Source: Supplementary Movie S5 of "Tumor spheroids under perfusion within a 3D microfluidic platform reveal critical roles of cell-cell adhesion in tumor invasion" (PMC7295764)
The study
The authors embed tumor spheroids in 3D type I collagen inside a microfluidic device, with or without a slow interstitial flow (2.0 µm/s) through the gel, and test how flow affects the cells of the spheroid. Each spheroid is grown from a 1:1 mixture of human metastatic breast tumor cells (MDA-MB-231, EGFP) and non-tumorigenic human breast epithelial cells (MCF-10A, dTomato). Spheroids chosen for analysis begin with MCF-10A cells in the core and MDA-MB-231 cells outside.

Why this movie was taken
It is the no-flow control for the MCF-10A cells. Only the red channel is shown (dTomato, marking MCF-10A cells); the MDA-MB-231 cells are present but not visible. Collagen is 1.5 mg/mL. Widefield fluorescence, 10X objective, middle plane of the spheroid; one image every 20 min for about 36 h, starting about 2 h after the gel set. The field is 420 µm × 420 µm (about 1.3 µm per pixel). Single panel, no printed clock or scale bar.

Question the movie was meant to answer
Without flow, how do the MCF-10A cells of a co-culture spheroid move and arrange themselves over time, relative to the spheroid and to each other?

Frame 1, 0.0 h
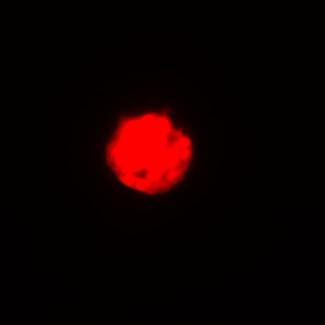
The MCF-10A cells begin as one cohesive core, held together by their own adhesions. They are non-tumorigenic epithelial cells, known from other work to express E-cadherin, whose junctions link to cortical actomyosin and let neighbours pull into a compact mass with a small surface. MDA-MB-231 cells are mesenchymal-like, with little E-cadherin, so in a mixed spheroid differential adhesion and cortical tension would be expected to sort MCF-10A inward and the tumor cells outward. The unlabelled surroundings here hold those tumor cells, unseen, and type I collagen, a fibrous matrix that cells can grip through integrins, pull on and invade. Without flow, only cell-generated forces, cell contacts, matrix and diffusing signals can rearrange the core; the movie asks whether it stays put, reorganizes or disperses.

About 2 h after gelation, dTomato marks a nearly round aggregate roughly 115 µm across, with no MCF-10A cells detached in the collagen, so cohesion still dominates. A notch and a few dim pockets near the margin are probably places where unlabelled MDA-MB-231 cells intermingle, though gaps or weakly expressing cells would look alike. Saturated, out-of-focus widefield signal merges the interior, so individual cells and their junctions cannot be judged there.

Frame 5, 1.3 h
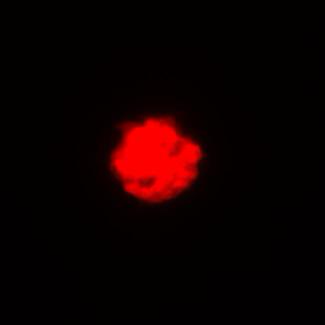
The MCF-10A core stays cohesive, but its edge is beginning to roughen as margin cells rearrange or push outward. The sharp notch seen at the start fills in within the first 20 min. The cells beside it then build into a blunt shoulder that is most prominent by 1.3 h, while dim tags extend at the opposite corners of the upper margin. These tags are probably MCF-10A protrusions or single cells gripping collagen or crawling among the unseen MDA-MB-231 cells, although tumor cells pulling on or pushing the core could deform it in the same way.

The two dim pockets persist and lengthen into slits, so they are real features of the core. That fits unlabelled cells wedged between MCF-10A neighbours, or gaps being stretched, and dTomato cannot separate the two. No MCF-10A cell has detached. The whole core, pockets included, also shifts about 10 µm almost as one body; with no fixed reference, gel or stage drift explains this as well as collective migration.

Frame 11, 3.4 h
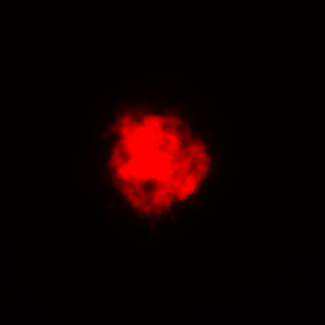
The MCF-10A core is loosening and expanding while staying connected, so its cells are spreading outward rather than compacting. The core widens steadily from about 120 to 140 µm, with no sudden burst. Its outer zone turns from a nearly solid mass into a mottled mesh, while the saturated center shrinks. Margin cells are probably crawling or elongating as MDA-MB-231 cells move between them or pull on the collagen, leaving fewer dTomato cells per area; flattening of the spheroid could also widen and thin it. Bleaching alone would not enlarge the outline.

The lower pocket persists, a new one opens on the opposite flank from the early shoulder by 2.4 h, and the shoulder itself breaks into bright strands. This favors local mixing or separation of neighbors over simple sorting into a tighter core. From about 3.0 h, a very faint process reaches some 25 µm beyond the lower margin, probably an MCF-10A protrusion, though it is too dim to be sure. No cell has clearly detached.

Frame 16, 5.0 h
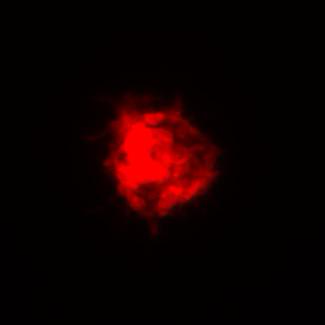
The MCF-10A core is now loosening asymmetrically, with a dense part persisting on one flank while the shoulder side opens into a sparse mesh. The core widens from about 140 to 160 µm, and dTomato drops gradually across the shoulder side while the opposite flank stays saturated. Uniform bleaching would not produce this pattern. MCF-10A cells are probably spreading apart, or being separated by unseen MDA-MB-231 cells; cells leaving the focal plane could add to the dimming. Without flow, the asymmetry probably reflects uneven local adhesion, matrix grip or tumor-cell distribution.

The lower pocket broadens toward the margin, and curved, ring-like outlines emerge in the mesh, perhaps MCF-10A cells wrapped around unlabelled cells or gaps. The faint lower process brightens with little tip advance, supporting a real protrusion that more cytoplasm is entering, though refocusing could contribute. Other spikes sharpen at the upper margin, and a faint streak reaches some 30 µm outward from the dense flank. The mass remains connected, with no clear detachment.

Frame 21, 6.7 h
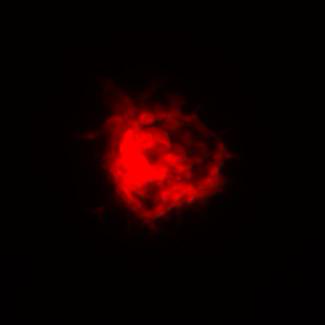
The MCF-10A mass is now reorganizing more than expanding, as cells gather into a connected rim and strands around dTomato-poor spaces. Its width grows only slightly, from about 160 to 165-170 µm. The shoulder side keeps emptying inside while its outer edge sharpens into a thin, curved band from about 5.7 h, so local redistribution fits better than bleaching. MCF-10A cells are probably moving or stretching along the margin as unseen MDA-MB-231 cells fill the spaces, but gaps or cells leaving focus remain possible.

One earlier ring-like outline deepens steadily into a pocket inside the dense part, while a bridge of MCF-10A signal closes the lower pocket's outer side. The small pocket on the dense flank fills in, so contacts are both opening and closing. Protrusions turn over too: the lower process shortens and fades, whereas a faint one at the upper margin grows to roughly 40 µm, suggesting probing of the collagen. No cell has clearly detached, though faint spots lie beyond the dense flank.

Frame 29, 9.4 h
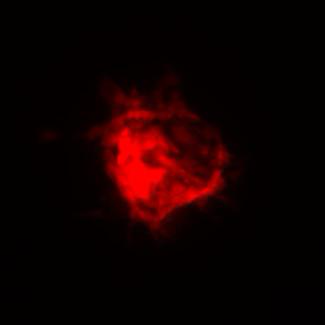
The MCF-10A mass has largely stopped widening and is remodelling internally, while one element at its edge moves into the collagen. Along the lower shoulder side, a lumpy band narrows into a bright, nearly straight rim, and a rounded body at the upper margin flattens into a tangential strip by about 9.1 h. Rim cells are probably elongating under actomyosin tension, though unseen MDA-MB-231 cells pressing outward could stretch them too.

Inside, strands align from the dense part toward the rim, and the inner pocket persists. The lower pocket mostly fills in, while a slit opens on the dense flank by 9.1 h, so neighbours keep exchanging.

Beyond that flank, the faint streak advances quickly until about 8.4 h, then slows. Its tip becomes a spot some 75 µm out, and the link dims until none is visible at 9.4 h. This is the first likely MCF-10A detachment, but a thin or out-of-focus tether may remain. Upper-margin protrusions also lengthen, to about 50 µm.

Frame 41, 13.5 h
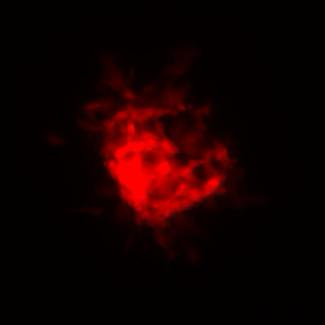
The MCF-10A mass holds its width near 170 µm while its rim first closes, then comes apart, so the enclosing band was transient. A thin arc of signal completes around the dTomato-poor shoulder by about 10.1-11.4 h, but its upper part fades and opens by 13.5 h. The straight lower rim meanwhile becomes shorter and lumpier, as if stretched cells relaxed or rounded up. Unseen MDA-MB-231 cells passing through could have broken the arc, though cells leaving focus would look similar.

Inside, MCF-10A cells gather around the persistent pocket, and from about 12.1 h strands bridge toward the rim and enclose a new pocket. The slit on the dense flank closes, so contacts are still being remade.

Faint upper processes now reach roughly 80 µm, and others spread below and beside the rim; probably they are elongated cells or protrusions gripping collagen. The apparently detached spot moves about 20 µm farther out until 10.8 h, then reverses by nearly 30 µm: this fits undirected wandering, or pulling by an invisible tether.

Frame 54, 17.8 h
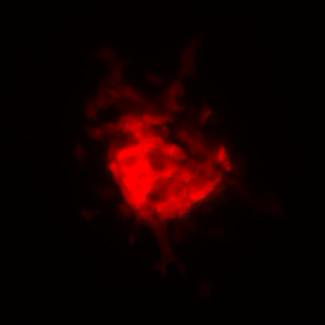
The MCF-10A cells now keep a cohesive core near 170 µm wide while sending out several connected strands, so they enter the collagen largely as extensions of the mass, with few separate spots. The upper strip draws inward and pulls away from the dense part except for a bridge, and a bright shoulder cell or cluster becomes nearly isolated by 15.5 h, then stretches into a pointed shape. Inside, the older pocket persists, another opens beside the lower rim from about 14.8 h, and the pocket near the shoulder fills. Unseen MDA-MB-231 cells probably still occupy some spaces.

The lower process becomes a continuous strand some 70 µm long with a forked tip, and about 17 µm wide, probably elongated cells gripping collagen. A very dim strand beyond the shoulder, first clear near 13.5 h, pushes its tip about 80-90 µm from the core by 14.8-16.1 h; its link fades, then shows again by 17.8 h, so it was probably thin or out of focus, not cut. The upper process on the shoulder side reaches about 100 µm by 14.8 h, then stalls.

A dim spot beyond the lower strand moves roughly 45 µm outward, while the spot beyond the dense flank returns another 35 µm, so outward travel is reversible for some cells. With several directions involved, this favors undirected exploration.

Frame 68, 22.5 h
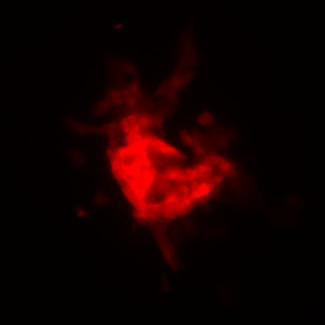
The MCF-10A core is consolidating into two dense arms around an open cleft, while its strands persist in the collagen. The interior strands merge by about 19.5-20.2 h into a bridge that reaches the nearly isolated shoulder cells and reincorporates them by 21.9 h, so that separation was reversible. Beside it, the persistent pocket widens toward the shoulder beneath a smooth, tapering arm. Tension along cohesive cells could shape this arm, as could unseen MDA-MB-231 cells occupying the cleft. The upper strip becomes a thick radial neck joined to the dense part.

The stalled upper process resumes, thickening and advancing roughly 15 µm. The lower process loses its fork, keeps its length and brightens as it widens to about 20 µm, as if more cells enter it, though refocusing could contribute. The dim strand beyond the shoulder stays linked, its tip nearly still. A new streak extends about 50 µm from the dense flank by 20.9 h.

Near the other upper process, a small compact spot is already separate by 19.9 h. It moves about 40 µm sideways in the next hour, touches or passes the tip of the process at 20.9 h, then travels about 35 µm outward by 22.5 h. It is probably a single motile cell; a fragment carried by a tumor cell is possible, and where it came from is not seen. Other outlying spots barely move, so dispersal remains uneven.

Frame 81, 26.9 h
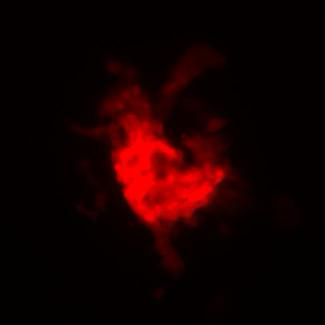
The MCF-10A core is closing its spaces and rounding off, so cohesion is regaining ground while the outer cells keep changing direction. The core narrows only slightly, from about 165 to 155 µm, mostly because the shoulder tip pulls inward, and the area covered by dense dTomato signal does not fall. Cells are therefore filling gaps and smoothing the outline more than the whole core is shrinking. The space beside the lower rim brightens steadily, most clearly after 25.6 h, turning that arm into a thick lobe, and the brightest part of the upper arm shortens and blunts. The cleft between them shrinks to a deeper pocket, where unseen MDA-MB-231 cells may remain. Renewed contacts could drive this, as could departing tumor cells, more dTomato per cell, or cells returning to focus; none of these is reported directly.

The upper process on the shoulder side reverses: its tip retreats about 10-15 µm from 22.9 h, then swings sideways and fans out by 26.2 h as its base dims. This resembles a crawling cell or group turning and spreading a broad front, perhaps losing its hold on the core. The lower process thickens at its tip without lengthening, and the dim strand beyond the shoulder holds its reach.

The detached spot pauses, jumps roughly 40 µm between 23.9 and 24.9 h, then leaves the field or focus by 26.2 h.

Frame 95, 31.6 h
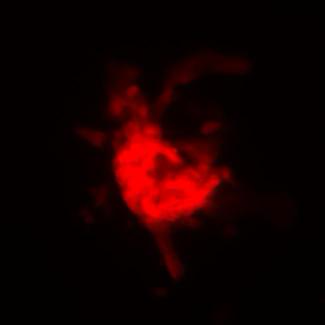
The MCF-10A core has settled into a cohesive, smoother-edged mass while cells at its fringe elongate and loosen. The core stays near 150-155 µm wide, the lower lobe fills further, and its outer margin becomes rounder, consistent with neighbours strengthening contacts and tensing a shared boundary. The deeper pocket persists, so a space, or unseen MDA-MB-231 cells, still resists closure.

At the fringe, the upper process turns its broad front into a narrow arc. Its tip travels roughly 30 µm sideways, mostly between 27.6 and 29.9 h, then stalls. A thin link to the core brightens from about 29.3 h, which weakens my suggestion that it was losing its hold. Curving around the core rather than heading outward, it may follow collagen or tumor-cell tracks. The dim strand beyond the shoulder likewise regains a broad, continuous link without advancing.

The streak from the dense flank shortens into a wedge, separated by a dim gap by 31.0 h, possibly a detaching cell. A small body also nearly separates at the shoulder tip from 29.3 h, and the radial neck resolves into rounded bodies, suggesting weaker contacts there. The lower process narrows with little advance.

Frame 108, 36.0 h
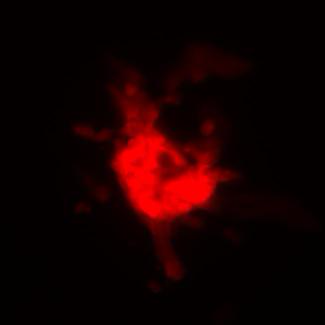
The MCF-10A core ends as a compact, cohesive mass with multicellular strands still joined to it. The core holds near 145-150 µm wide. The lower lobe fills into a dense, blunt body as its pointed shoulder edge draws in, fitting tension across cohesive neighbours, though a dim process still projects there. The deep pocket narrows but persists, so sorting remains incomplete or unseen MDA-MB-231 cells still occupy it.

In the upper arc, the brightened link rounds into a small body by 33.6 h, then fades into patches. The arc broadens and dims with little tip advance, so its hold on the core is again in doubt. The neck's rounded bodies blend into a tapered wedge, and the flank streak lengthens back toward the core, weakening my earlier readings of weak contacts and detachment. The dim strand beyond the shoulder, stalled for some 14 h, advances again after about 33 h, by roughly 20-35 µm to near the field edge. It is about 30 µm wide and still attached, so probably several cells moving together out of focus. The lower strand also keeps its length and hold.

Without flow, most MCF-10A cells stay together, and those that enter the collagen mostly do so as connected strands in several directions, consistent with collective invasion. Single cells cannot be resolved inside the strands, and only a few spots look separate.

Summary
MCF-10A cells balance adhesion to one another against spreading into collagen and among unseen MDA-MB-231 cells. They begin as a compact core about 115 µm across (0 h). Over the first 5-7 h the core loosens unevenly to about 165 µm: one flank stays dense while the other opens into a mesh. From about 7 to 18 h the cells mainly rearrange; a rim closes and breaks, pockets open and fill, and connected strands extend into the surroundings, so that by about 20-24 h the signal with its strands spans roughly 220 by 300 µm. A spot beyond the dense flank moves out and then returns. By 22 h nearly isolated cells have rejoined, while a compact separate spot passes an upper strand and later leaves view. From about 23 h the core narrows slightly, to 145-155 µm, fills most spaces and smooths its margin without losing dense area, while strands persist, turn or, late, advance again. Renewed contacts and actomyosin tension could drive this tidying, though neither was imaged; departing tumor cells, rising dTomato or focus changes could contribute.

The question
Largely answered for the group, not for single cells. Without flow, most MCF-10A cells stay together: they loosen (0 versus 5.0 h), remodel around spaces (13.5 and 22.5 h), then fill in without regaining their initial size or roundness (36.0 h). A minority enter the collagen, mostly as strands about 20-30 µm wide that stay joined to the core for many hours and point in several directions; only a few spots separate, and one reverses. This fits collective invasion with no single sustained direction. Saturated widefield signal hides individual cells, and faint spots may remain tethered. The core's own displacement cannot be separated from drift, and position relative to the whole spheroid is unresolved without the tumor-cell channel. A second no-flow spheroid (Movie S1) also keeps one core, while the flow movie (S6) shows its core breaking into scattered cells; single examples suggest, but do not establish, an effect of flow.

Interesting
1. The core expands, then fills in. Its dense area never falls after the early expansion, so I doubt a whole-core contraction. Tumor cells may first separate MCF-10A neighbors, which later readhere, or MCF-10A cells may grow into the gaps. I am fairly sure of the outline change but not its cause. Two-channel confocal imaging with a nuclear marker, plus E-cadherin blocking or myosin inhibition from about 20 h, would test this.

2. Strands persist at particular sites: the lower one to 36 h, a dim one beyond the shoulder that stalls and then advances, and an upper one that curves around the core. In other work MCF-10A-only spheroids stayed non-invasive in collagen, while malignant leader cells can open matrix tracks that epithelial followers use [PMC5301232]. Persistence here is clear, guidance a guess. Collagen reflection imaging, MMP inhibition and MCF-10A-only spheroids in this device would test it.

3. A pocket emerging as a ring by 5.0 h seems to survive, reshaped, to 36 h while other pockets fill. It could hold tumor cells, dead cells or fluid, as an early lumen would. In the two-channel no-flow spheroid (Movie S1), a similar lasting dim center lies over a bright EGFP mass, which makes trapped tumor cells the likeliest content, but that is another spheroid. I am moderately sure this is one continuing space. EGFP imaging, a death dye and apical polarity staining would distinguish these.

